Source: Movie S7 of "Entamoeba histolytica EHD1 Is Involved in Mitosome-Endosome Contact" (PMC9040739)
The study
The authors study EHD1, an EH domain-containing protein of this amoeba, which infects the human large intestine. They express tagged EHD1 in trophozoites (the motile, feeding stage) and ask where it is in the cell and whether it takes part in different kinds of uptake.

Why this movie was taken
It is part of the test of phagocytosis (ingesting whole cells) and trogocytosis (ingesting bites of cells). Live trophozoites expressing GFP-EHD1 (green) were mixed with Chinese hamster ovary (CHO) cells stained with CellTracker blue (blue), so blue marks CHO cells and material taken from them. Single panel, confocal microscope, stage at 35°C. Imaging began a few minutes after mixing; the frame interval is not stated and no clock is printed. 24 frames. Scale bar 5 µm according to the caption.

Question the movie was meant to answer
Where is GFP-EHD1 in living amoebae in the presence of CHO cells, and does its distribution relate to ingested material?

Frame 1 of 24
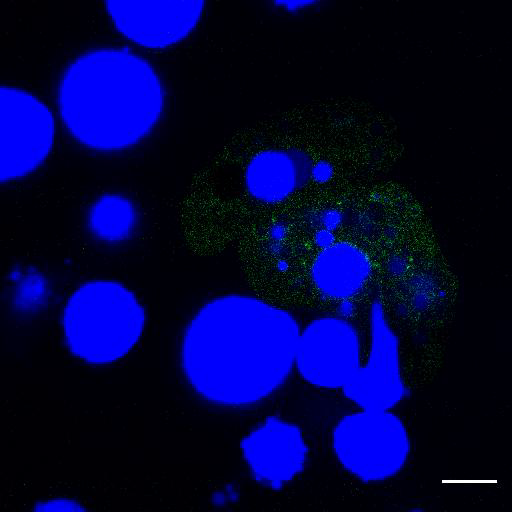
Trophozoites of *E. histolytica* feed on host cells. Work elsewhere shows that they attach largely through a Gal/GalNAc lectin, then use actin to engulf a cell whole or to pinch off bites (PMC5574710), and the resulting vacuoles mature by exchanging membrane with endosomes and lysosomes. In mammalian cells, EHD1 is recruited from cytoplasm to endosomes and helps cut their membrane (PMC7511005), so the question here is whether GFP-EHD1 gathers on forming bites, on ingested vacuoles, or on neither.

Feeding is already under way. The amoeboid outline, probably two touching trophozoites, contains many CellTracker-positive bodies, from specks to spheres about 5 µm wide. Most are smaller than the CHO cells outside, which fits bites, though the largest could be small whole cells or their fragments. Dimmer bodies may be partly digested, or may lie out of focus. At the lower edge, a CHO cell is drawn into a tapering tongue that reaches into the amoeba while its wider body stays outside, a shape expected of trogocytosis; no piece has yet been seen to detach.

GFP-EHD1 is mostly diffuse and weak in the cytoplasm, with small, probably endosomal puncta. It already traces part of one large inclusion, the round one just inside the tongue's tip, most clearly on its inner side; the similar-sized inclusion in the neighbouring amoeba has no rim. EHD1 is therefore on some ingested vacuoles but not all. It forms no clear coat around the tongue.

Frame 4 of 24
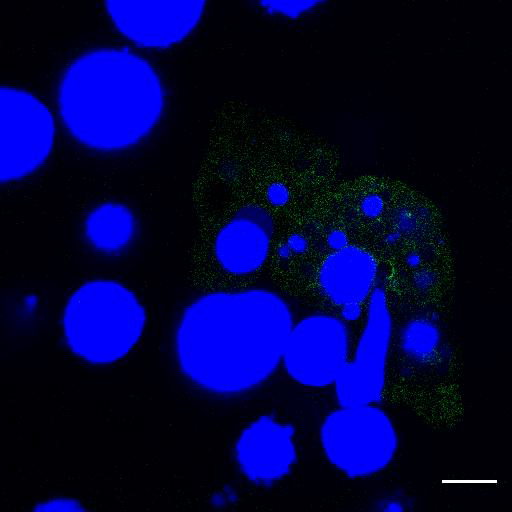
The trophozoites keep pulling on the same CHO cell without yet severing a piece. Its tongue has become longer and smoother and reaches slightly deeper, while the amoeba pushes a lobe down alongside it. Probably actin-driven extension and contraction draw the prey out, though the movie has no actin marker.

The first local change in GFP-EHD1 is here: a faint signal beside the tongue's tip sharpens into a short arc bordering a small, dimly CellTracker-positive space. This could be EHD1 joining the membrane at the end of the bite, or an endosome or older vacuole lying next to it. The sides of the tongue remain largely unlabelled, so any recruitment is local.

The neighbouring lobe, probably a second trophozoite, has flowed onto the largest CHO cell, whose contacted face is now indented. Its large inclusion travels with the cytoplasm, and the dim crescent swings around it while staying attached, perhaps dye in the lumen of a shared vacuole. It has no clear EHD1 rim.

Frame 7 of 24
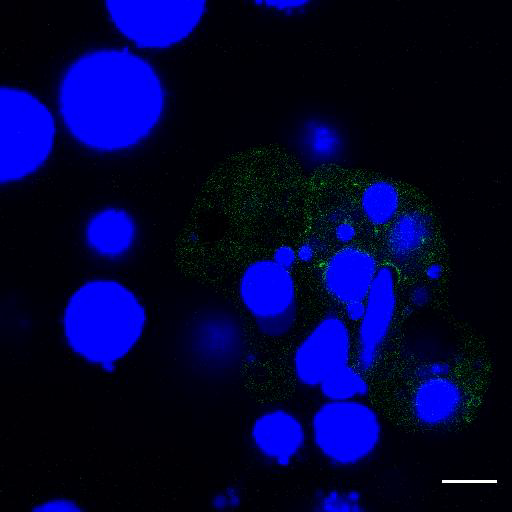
The trophozoite now appears to have bitten through its prey. The tongue stayed joined to the CHO cell through frame 6, then within one frame interval became a separate spindle with a tapered tail, leaving a stump on the remaining prey. Contraction at the neck probably cut it. Unattached CHO cells keep the same section size, so the focal plane held steady; the link could still have tilted out of it, as the largest CHO cell did when it was probably pushed aside by the amoeba.

Before the break, GFP-EHD1's arc grew into a cap over a dark space ahead of the tongue; the tip then advanced to meet it. This weakens the idea of a neighbouring vacuole: EHD1 probably sits on the inner end of the trogocytic cup. No clear EHD1 collects at the neck, so the frames give no support for it making the cut. Small EHD1-rimmed vesicles, one beside the cap at frame 6, suggest endosomes that may exchange membrane with it. The older round inclusion next to the cap also gains a bright EHD1 patch, on its side away from the bite, so recruitment is not restricted to forming cups.

Amoeba lobes now flank the remaining prey, perhaps to take more.

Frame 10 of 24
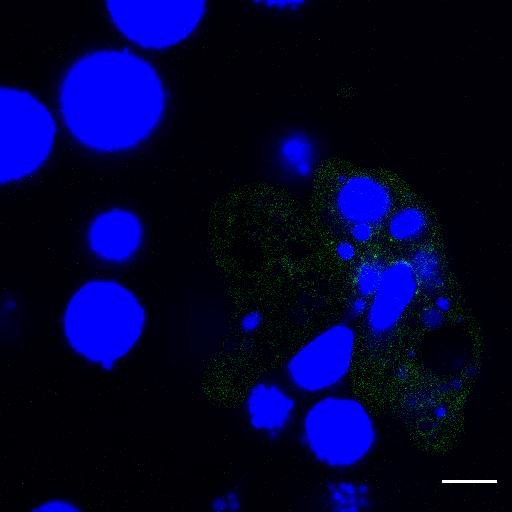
The severed bite is settling into the trophozoite as an internal vacuole. Its tail shortens frame by frame and the spindle rounds into a plump ellipsoid, widening from about 2.5 to 3.4 µm, while the gap to the remaining prey widens. This supports separation of the spindle at frame 7, and probably reflects relaxation of stretched prey material once the pulling ended. The stump on the remaining prey shrinks and is gone from view by frame 10.

GFP-EHD1's broad cap breaks up by frame 8, leaving a patch on one flank; a thin, partial rim then hugs the inner end again at frames 9 and 10, with puncta alongside. EHD1 therefore loosens from the cup after the cut but does not leave the vacuole altogether. The rear of the bite shows no clear enrichment.

The older round inclusion beside the bite keeps bright EHD1 patches on its inner side while its section shrinks, so two neighbouring prey vacuoles now carry EHD1. Below it a small CellTracker-positive bead lies on a faint strand toward the tapering tip of the remaining prey, perhaps a stalk left from an earlier bite. Other inclusions shrink, swell or vanish within a frame or two; cytoplasmic streaming through focus explains this better than digestion.

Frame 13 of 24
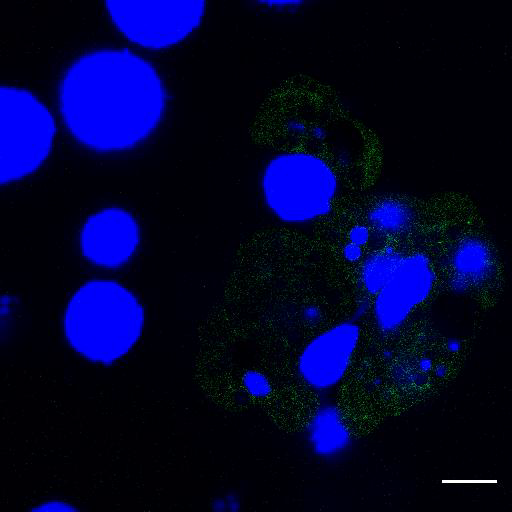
The trophozoites now seem to be holding the same prey by a tether while a further amoeba joins. The remaining CHO cell keeps a teardrop shape, and a thin CellTracker strand from its tip becomes clearer by frame 13. It leads not to the severed spindle but toward the dimmer body beside it, which is the older round inclusion present since the first frame. That inclusion may be an earlier bite still linked to the same prey. Its section enlarges again over the interval after shrinking before; a change of depth explains this at least as well as prey cytoplasm flowing in.

GFP-EHD1 forms a chain of puncta around small dark vesicles at frame 11, above the inner side shared by the older inclusion and the bite. It weakens but a patch is still there at frame 13, while the rim on the bite itself fades. This is consistent with endosomal traffic next to the two vacuoles.

Another trophozoite comes into view and, by frame 13, curves over a CHO cell in a broad cup. Its contact face shows no distinct EHD1 coat, so wrapping alone may not recruit it. Below the first prey, amoeba lobes close in and leave a narrow opening as the CHO cell there slips out of the plane.

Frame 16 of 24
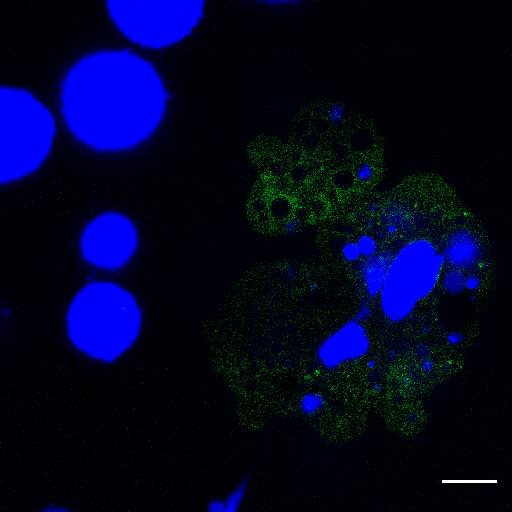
The trophozoites close around the remaining piece of CHO cell. It shifts inward and its section falls from about 5.0 to 3.8 µm and becomes angular, while amoeba lobes close off the opening beneath it by frame 16. Unattached CHO cells keep their size, so the focal plane is steady and the piece itself is being moved or reshaped; closure above or below this plane cannot be judged. The tether to the older inclusion persists and brightens at its prey end, as if prey were being drawn into it, while that inclusion's section shrinks at frame 16.

The upper trophozoite's CHO cell is half gone at frame 14 and absent at frame 15, with amoeba cytoplasm occupying its place. The amoeba holds only CellTracker-positive bodies of 1 to 2 µm, so it more likely pushed the cell out of the plane than swallowed it. There, GFP-EHD1 brightens as the cell body fills the plane, and by frame 16 outlines several CellTracker-negative vacuoles, one especially clearly. GFP-EHD1 amoebae filmed without prey show similar rims, so these probably mark ordinary endosomes or macropinosomes. EHD1 puncta also appear beside the enclosed prey, possibly endosomes, but only at frame 16, when a thin EHD1 line also returns to one flank of the severed bite.

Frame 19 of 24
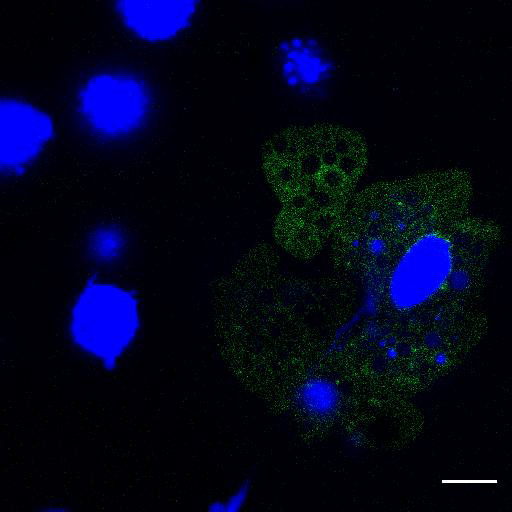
The trophozoites appear to be holding a long, stretched thread of prey. At frame 17 a CellTracker strand about 17 µm long runs from beside the severed bite, where the older inclusion had been, through a small thickening between the amoeba lobes to the pointed process of a CHO cell outside. Its outer part is lost and the rest is in pieces at frame 18; only the inner part is clear at frame 19. The amoebae may have drawn it out from that cell, and it may have snapped, but a strand that thin could also just leave focus.

The focal plane did shift: the free CHO cells all shrink or turn spiky together at frame 17, further at frame 18, then partly recover. The remaining prey piece and the older inclusion vanish with that shift, so their loss says nothing about uptake or digestion.

The main bite stays plump and bright, with no visible sign of digestion. GFP-EHD1 traces a thin, uneven rim around its inner end and one flank throughout frames 17 to 19, with puncta alongside at frame 19. The rim was returning before the shift, so some EHD1 probably stays on or returns to the ingested vacuole, though the new section may show it better. The upper trophozoite still shows EHD1 around CellTracker-negative vacuoles.

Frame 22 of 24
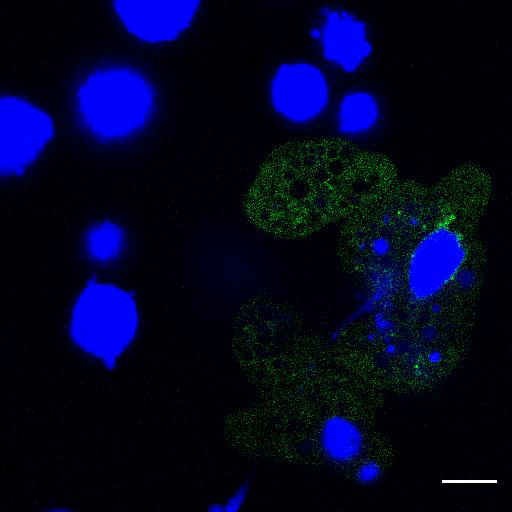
GFP-EHD1 is gathering again at the inner end of the ingested bite, now on what look like neighbouring endosomal membranes. The thin rim gains a line of puncta at frames 20 and 21, which becomes a bright, elongated cluster about 2 µm long projecting from that end by frame 22. Unattached CHO cells keep the same section size over these frames, so a refocus does not explain its growth, though amoeba movement could carry it into the plane. EHD1-bearing vesicles or tubules may be docking with the vacuole or being drawn off it; without a cargo or membrane marker, the direction is open. EHD1 thus builds up well after the bite separated. The bite itself stays bright and shifts slightly toward a newly extended lobe.

The lower amoeba withdraws from the cleft and carries its CellTracker-positive body along. The remaining prey strand now borders this opening, so it may lie at the cell surface rather than inside. Its outer stretch toward the outside CHO process does not reappear although the plane has returned close to that of frame 17, which makes a real break or a sideways move more likely than focus alone.

Beside the upper trophozoite, two CHO cells come into focus from faint haze. One may be the cell lost at frame 15, which would fit its not having been swallowed. That trophozoite's EHD1 vacuole rims fade, leaving one short streak.

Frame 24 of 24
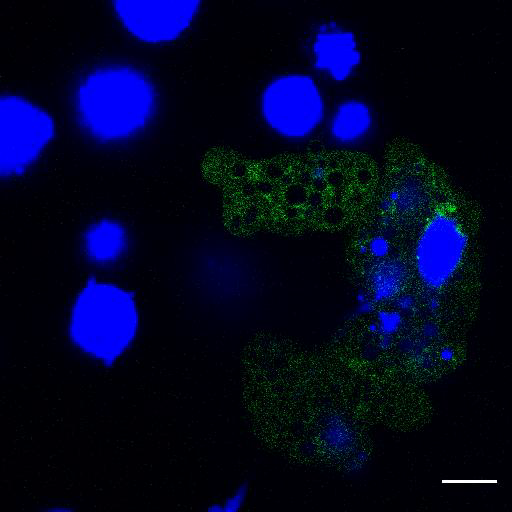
GFP-EHD1 keeps building at the inner end of the ingested bite. Its projecting cluster widens at frame 23 and forms a compact clump of about 2 µm² by frame 24, with patches on both shoulders of the vacuole; the brightly labelled area has grown by more than half since frame 22. Lasting three frames while the bite turns, it probably marks endosomal membrane attached to this vacuole rather than passing by. Clusters of EHD1 also occur in amoebae filmed without prey, so it is the attachment, not the cluster itself, that points to the bite. Overall, EHD1 concentrates locally on the forming cup and on some ingested vacuoles, including an older inclusion early on; the bite stays bright, and fusion, fission and digestion remain unresolved.

The upper trophozoite stretches and sends out a blunt lobe. A cleft now separates it from its neighbour, and it is clearly richer in GFP-EHD1, supporting two cells. Its vacuoles remain mostly CellTracker-negative, several with faint EHD1 rims again, but a dim CellTracker spot at frames 23 and 24 may be a small bite. The three nearby CHO cells shift with its retreating edge while other CHO cells stay put, suggesting attachment outside this plane.

The lower amoeba's prey body dims, probably by leaving focus.

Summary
E. histolytica* trophozoites feed by drawing host cytoplasm into a cup, cutting it off and processing it in a vacuole that trades membrane with endosomes (known from other work). Here, amoebae already carrying many CellTracker-positive bodies at frame 1 pulled a CHO cell into a tongue that lengthened by frame 4 and appeared separate at frame 7, probably a trogocytic bite. It rounded into a plump vacuole by frames 10 to 13 and stayed bright to frame 24, with no visible digestion. GFP-EHD1, otherwise diffuse, formed an arc at the tongue's inner end by frame 4 and a cap by frames 6 to 7. The cap broke up at frame 8; a thin rim showed at frames 9 to 10, faded by frame 13, returned at frames 16 to 17, and a bright cluster grew at its inner end from frame 20 to 24. An older round inclusion beside the bite carried partial EHD1 rims and patches from frame 1 to about frame 10. Another trophozoite cupped a CHO cell at frame 13 without completing visible uptake, and showed EHD1 around CellTracker-negative vacuoles from about frame 16. Amoeboid movement and focal shifts at frames 17 to 19 limit tracking of other prey; the plane was steady when the bite separated and when the late cluster grew.

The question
Partly answered. GFP-EHD1 is mostly cytoplasmic, with puncta and local membrane patches. Its distribution does relate to ingested material: it caps the inner end of one forming bite (frames 4 to 7), then marks the same vacuole as a partial rim and clusters (frames 9 to 10 and 16 to 24), and it partly outlines a second, older inclusion (frames 1 to 10). The association is selective and intermittent. Many other CellTracker-positive bodies lack a clear rim, including a similar-sized inclusion in the neighbouring amoeba, the cupped CHO cell at frame 13 has no distinct coat, and CellTracker-negative vacuoles also carry EHD1 (frames 16 to 20), as they do in amoebae filmed without prey. In the same study's fixed HA-EHD1 amoeba, thin EHD1 outlines follow large prey inclusions. One well-followed bite and a single plane leave open how general this is. No whole-cell phagocytosis was clearly seen, and the movie cannot show that EHD1 is required.

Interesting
First, EHD1 capped a dark space ahead of the bite's tip, while the neck showed no clear enrichment when it broke (frames 4 to 7). EHD1 may shape or deliver membrane at the cup's base rather than cut the neck. By contrast, another *E. histolytica* protein, the kinase AGCK1, marks the trogocytic tunnel and leaves the new vacuole rapidly (PMC5524646). I am moderately confident of the position, less of the function. Fast volumetric imaging with membrane and actin markers, plus EHD1 knockdown, would test it.

Second, EHD1 thinned on the bite and later accumulated again, strongest at frames 22 to 24. This could mark endosome docking or membrane recycling. I am fairly confident of the late cluster, which grew from about 0.5 to 2 µm² without a change of focus, less of the earlier loss and return, which partly overlaps the focal shift, and unsure of its direction. Endosomal markers, correlative electron microscopy and an ATPase mutant could separate these.

Third, a thin CellTracker strand linked the remaining prey to the older inclusion (frames 10 to 16) and at frame 17 reached about 17 µm to the process of an outside CHO cell. It may be a stalk left by an earlier bite that delays complete scission, or a drawn-out CHO process. The outer part did not return when focus did. Confidence in its continuity is low; prey membrane dye, z-stacks and photobleaching would test it.

